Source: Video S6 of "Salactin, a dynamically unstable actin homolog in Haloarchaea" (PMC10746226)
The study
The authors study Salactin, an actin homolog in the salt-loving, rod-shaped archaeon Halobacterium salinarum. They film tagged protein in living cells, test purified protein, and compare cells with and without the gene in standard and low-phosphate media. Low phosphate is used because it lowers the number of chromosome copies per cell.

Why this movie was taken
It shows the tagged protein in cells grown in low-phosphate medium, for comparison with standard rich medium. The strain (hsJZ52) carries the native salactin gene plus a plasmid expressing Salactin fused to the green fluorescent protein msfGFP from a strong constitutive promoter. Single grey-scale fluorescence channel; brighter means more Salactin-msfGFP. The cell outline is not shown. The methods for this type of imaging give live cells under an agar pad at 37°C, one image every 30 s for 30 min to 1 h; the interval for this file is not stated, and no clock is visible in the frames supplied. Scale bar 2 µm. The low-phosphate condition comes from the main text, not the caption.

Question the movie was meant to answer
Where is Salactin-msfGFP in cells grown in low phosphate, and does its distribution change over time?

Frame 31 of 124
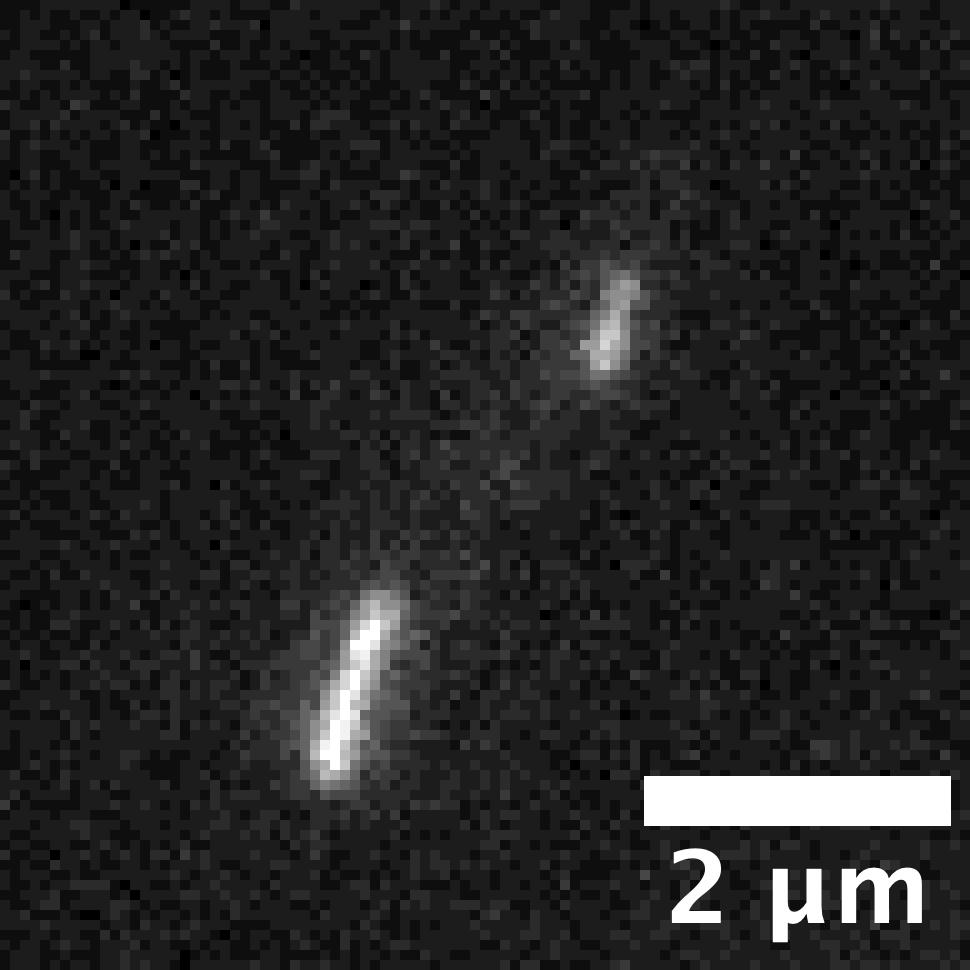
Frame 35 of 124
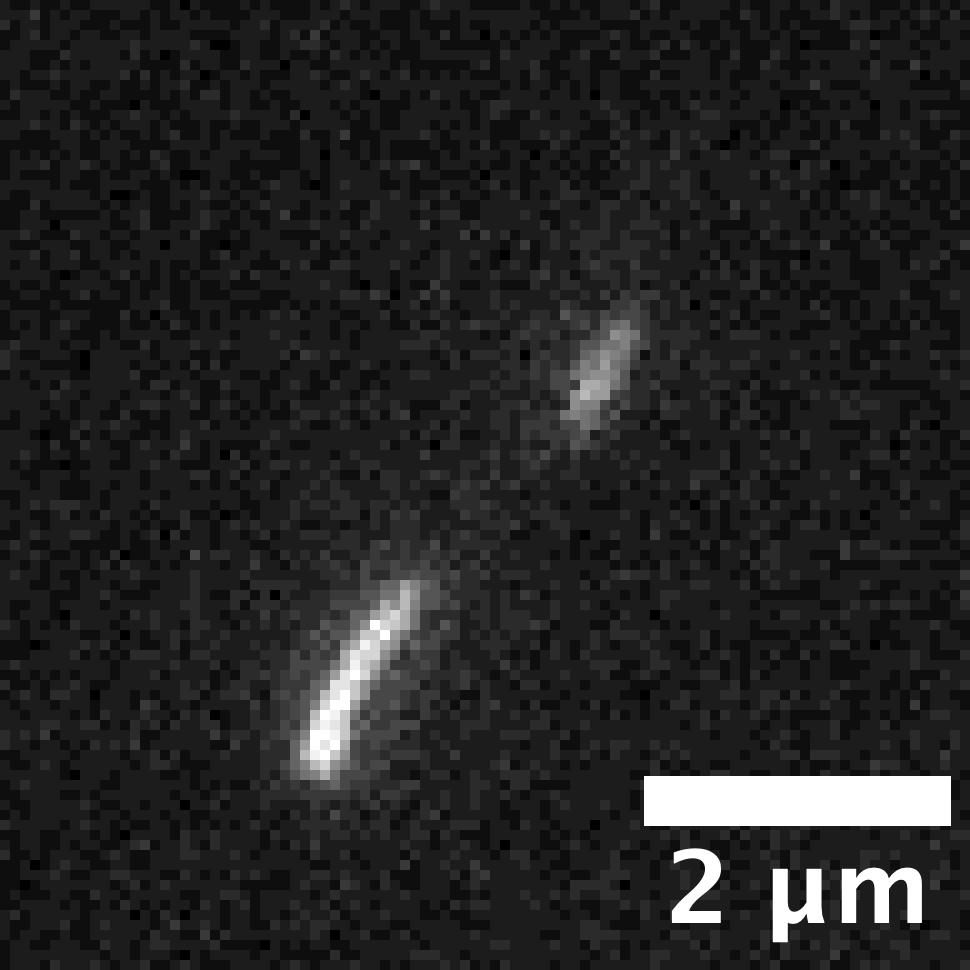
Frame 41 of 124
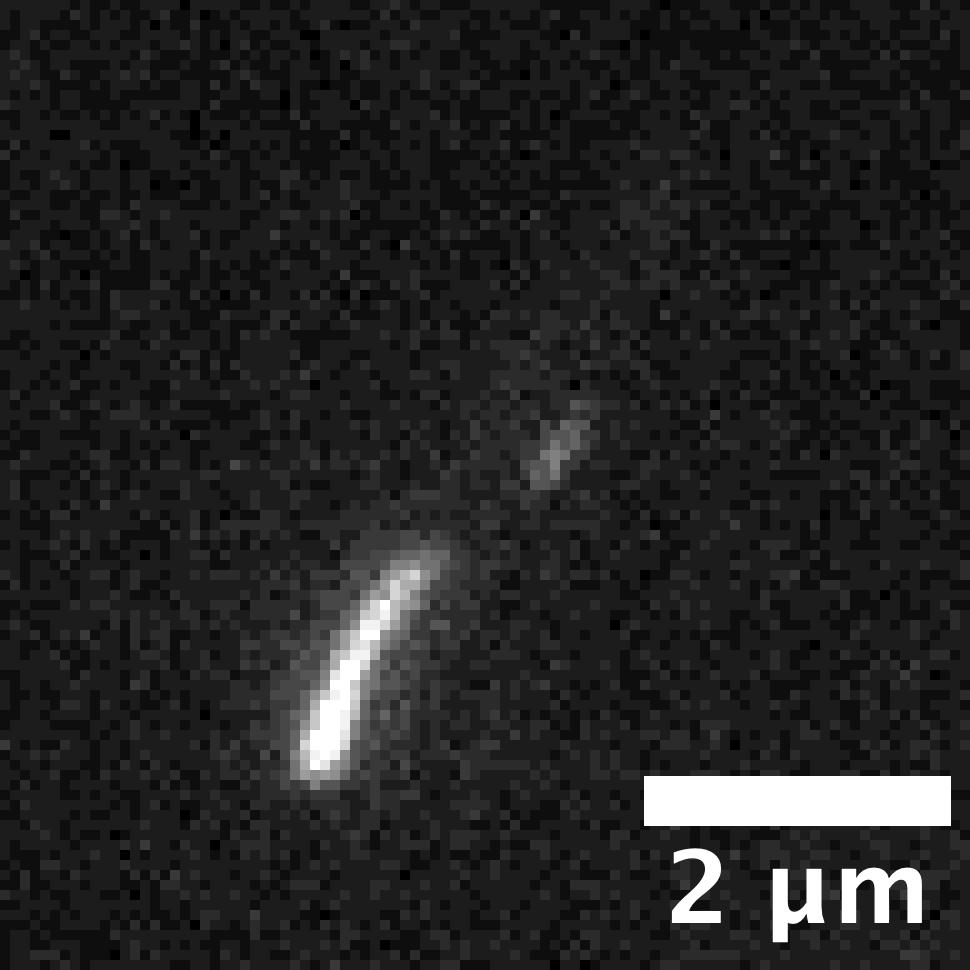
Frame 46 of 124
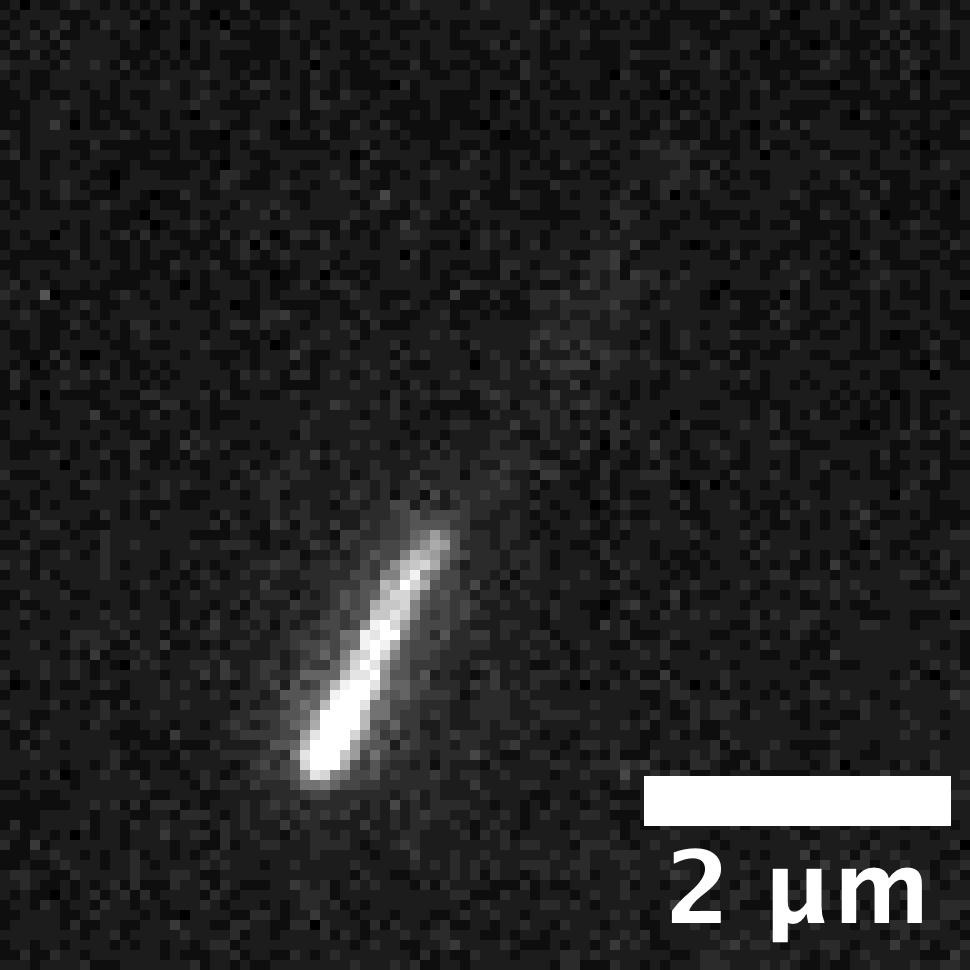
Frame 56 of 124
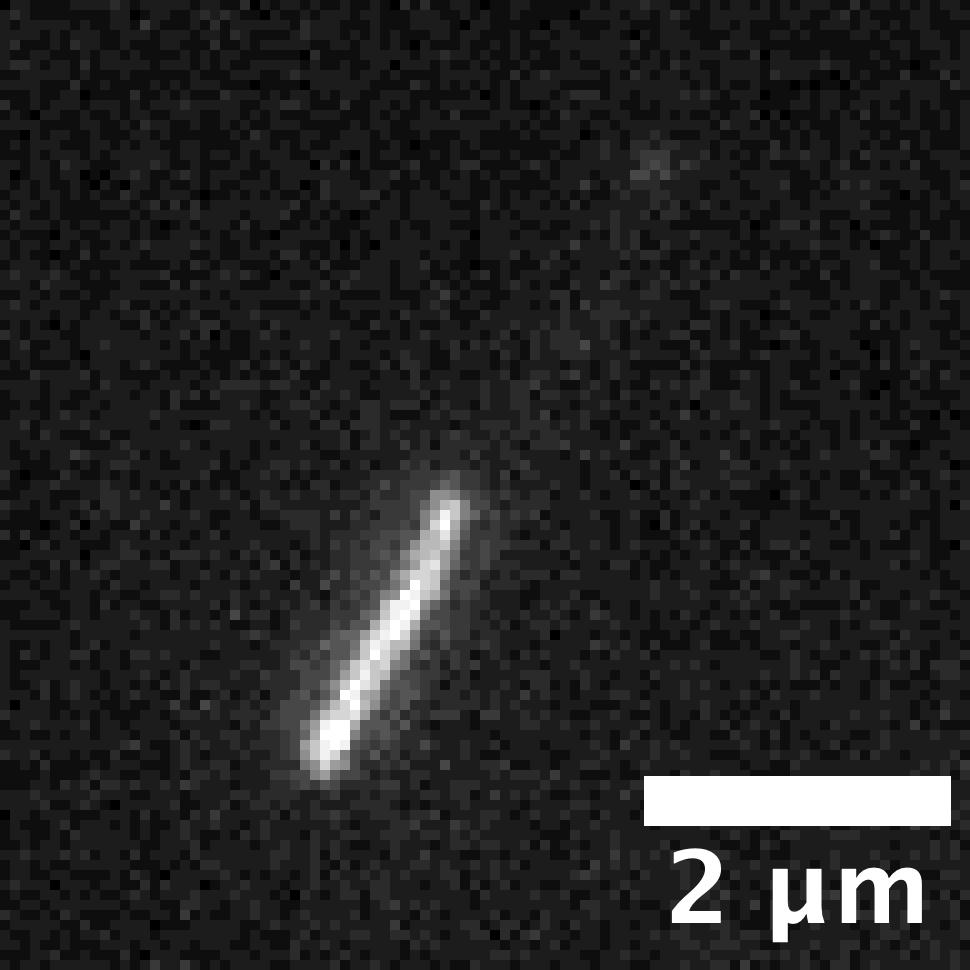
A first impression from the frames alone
The inner, growing end seems to outlast the rest of the filament in three separate breakdowns. Seen: between frames 29 and 31 the thin poleward half of one filament disappears while its inner half stays with its tip nearly in place. At frame 79 the shaft of the long bundle dims in one step, but a patch at its inner tip stays brighter. At frame 102 the 3.2 µm shaft disappears, yet a faint spot remains where the inner tip had been. The notes treat these as three unrelated leftovers. Known: in dynamically unstable polymers, recently added nucleotide-bound subunits are usually the most stable part. Inference: Salactin may break down by severing, or by loss from its older poleward part, leaving a stabilised cap, rather than by shrinking from the growing tip. Overlapping filaments of different length could give the same picture, and the frame 102 spot is faint.

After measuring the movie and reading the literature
Leftover filament tips may be overlapping filaments
In one cell of a salt-loving archaeon, pieces of Salactin filament sometimes stay near mid-cell after a collapse; in the one clearest case of three the tip lost as much signal as the rest, which fits overlapping filaments better than a protected tip, and the other two cases cannot be decided.

What cannot be tested comes first. At 5 s per frame a collapse is over within one frame, so neither the direction of loss nor a nucleotide cap can be seen. All three events come from one cell.

The first reader saw filament inner ends outlasting the rest in three Salactin breakdowns. Inner signal is indeed left in 3 of 3. The question is whether it belongs to the filament that vanished.

Only one event answers clearly. At 78/79 the signal lost is nearly the same along the shaft (482 to 390) and at the tip (395). The tip looks spared because it already carried extra signal, similar before and after. The bundle tip keeps growing. One filament of a bundle seems to have gone along its whole length.

At 30/31 the answer is open. A bright inner segment was visible beforehand, which suggests a separate filament. But compared with the mean of frames 26-30, the innermost 0.4 µm loses almost nothing; compared with frame 30 alone, loss is spread more evenly. The surviving mass falls between the two predictions, because the earlier frames are noisy.

At 101/102 the spot is well above noise (20.9 against at most 8.3 afterwards) but lasts one frame. It lies past the old tip, and similar spots appear away from tips at frames 2-10. Against the bundle reading, the far 3.4-3.8 µm loses nothing, and shaft and extra inner signal vanish together.

Of the other steps, 116/117 and 49/50 leave no inner remnant, while at 16/17 the inner part stays as a fork arm disappears. Video S1 (about four whole-length collapses, two ambiguous) and Video S2 (two, by eye) show no clear retained tip, but run at 30 and 10 s per frame. In S2 the inner speckle goes first once. In S1 at 46/47 an inner tip outlasts a brighter middle stretch.

The paper already infers that apparent filaments are bundles (Fig 2E), and Fig S11 shows this cell, detached piece included, without comment. ATP caps are a known ParM concept.

So the cap idea is not supported, though not excluded in two of three events. What is left as new is small: one position-resolved collapse, and one short piece that survived 55-60 s away from the pole. Its origin is untested.

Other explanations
(a) Severing or poleward-first loss leaving a nucleotide-stabilised inner cap, in at least one event (about 20%). For: innermost signal spared at 30/31 by the five-frame reference; retained or gained signal at the far end at 101/102; inner part kept at 16/17. Against: tip loses as much as shaft at 78/79; no inner remnant at 116/117; S2 26/27 loses the inner-tip speckle and keeps a poleward one; the frame 102 spot lies about 0.26 µm past the old tip. No frame shows a gap opening in a continuous shaft. Direction of loss and nucleotide state are untested.
(b) Off-pole segments made earlier by partial loss or severing, exposed later; compatible with the bundle reading (about 25%). For: fixed poleward edges near 4.15 and 2.4 µm. Side nucleation or fragment capture would look the same.
(c) Focus or tilt (about 10%). It could explain the noisy rise of the inner segment at frames 25-30. Against: one-frame uniform step at 78/79 with a slight diffuse rise (3.5-4.4 µm).
(d) Bleaching of older subunits: too gradual for one-frame steps; may add to the tip excess.
(e) Saturation: small, and would exaggerate sparing at 78/79.

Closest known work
Nearest: PMC10746226 (opened): same protein and, in Fig S11, the same cell; bundles and stepwise collapse already reported. Left as new: only position-resolved loss at one collapse and the timing of one detached piece (55-60 s). PMC3794156 (opened, passages): ParM ATP cap and disassembly when it is lost; structural, no cap left behind after collapse. PMC4911067 (opened, passages): pSK41 ParM-YFP read as bundles, citing R1 ParM bundles of three to five; no catastrophic disassembly. PMC9252579 (abstract only): model of actin severing near barbed ends with reannealing. PMC7018511 (abstract only): microtubule GTP cap.

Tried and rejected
Tests the claim needs: (1) does the tip lose less than the shaft? Run: no at 78/79; undecided at 30/31 (depends on reference frames); yes at the far end at 101/102. (2) Does the surviving mass match a prior segment or the whole inner end? Run at 30/31: inconclusive; my first reading used only frames 29-30. (3) Which end goes first? Cannot be run at 5 s/frame. (4) Nucleotide state or a hydrolysis-defective mutant: no data. (5) Repeat in other movies: run, none clear, slower frame rates. Formal error bars on loss profiles (bootstrap) were not computed. Noise as the cause of the frame 102 spot: rejected. In Video S1 at 46/47 a bright mid-filament stretch (1.8-2.2 µm, 65 to 35) dims while the tip stays (28.8 to 35.5), so the inner end also outlasts a brighter stretch there; this fits overlap but is one noisy 30 s step. At S1 48/49 a weak residue remains at 2.6-3.0 µm (12.1 against about 5.5 beside it) for one frame.

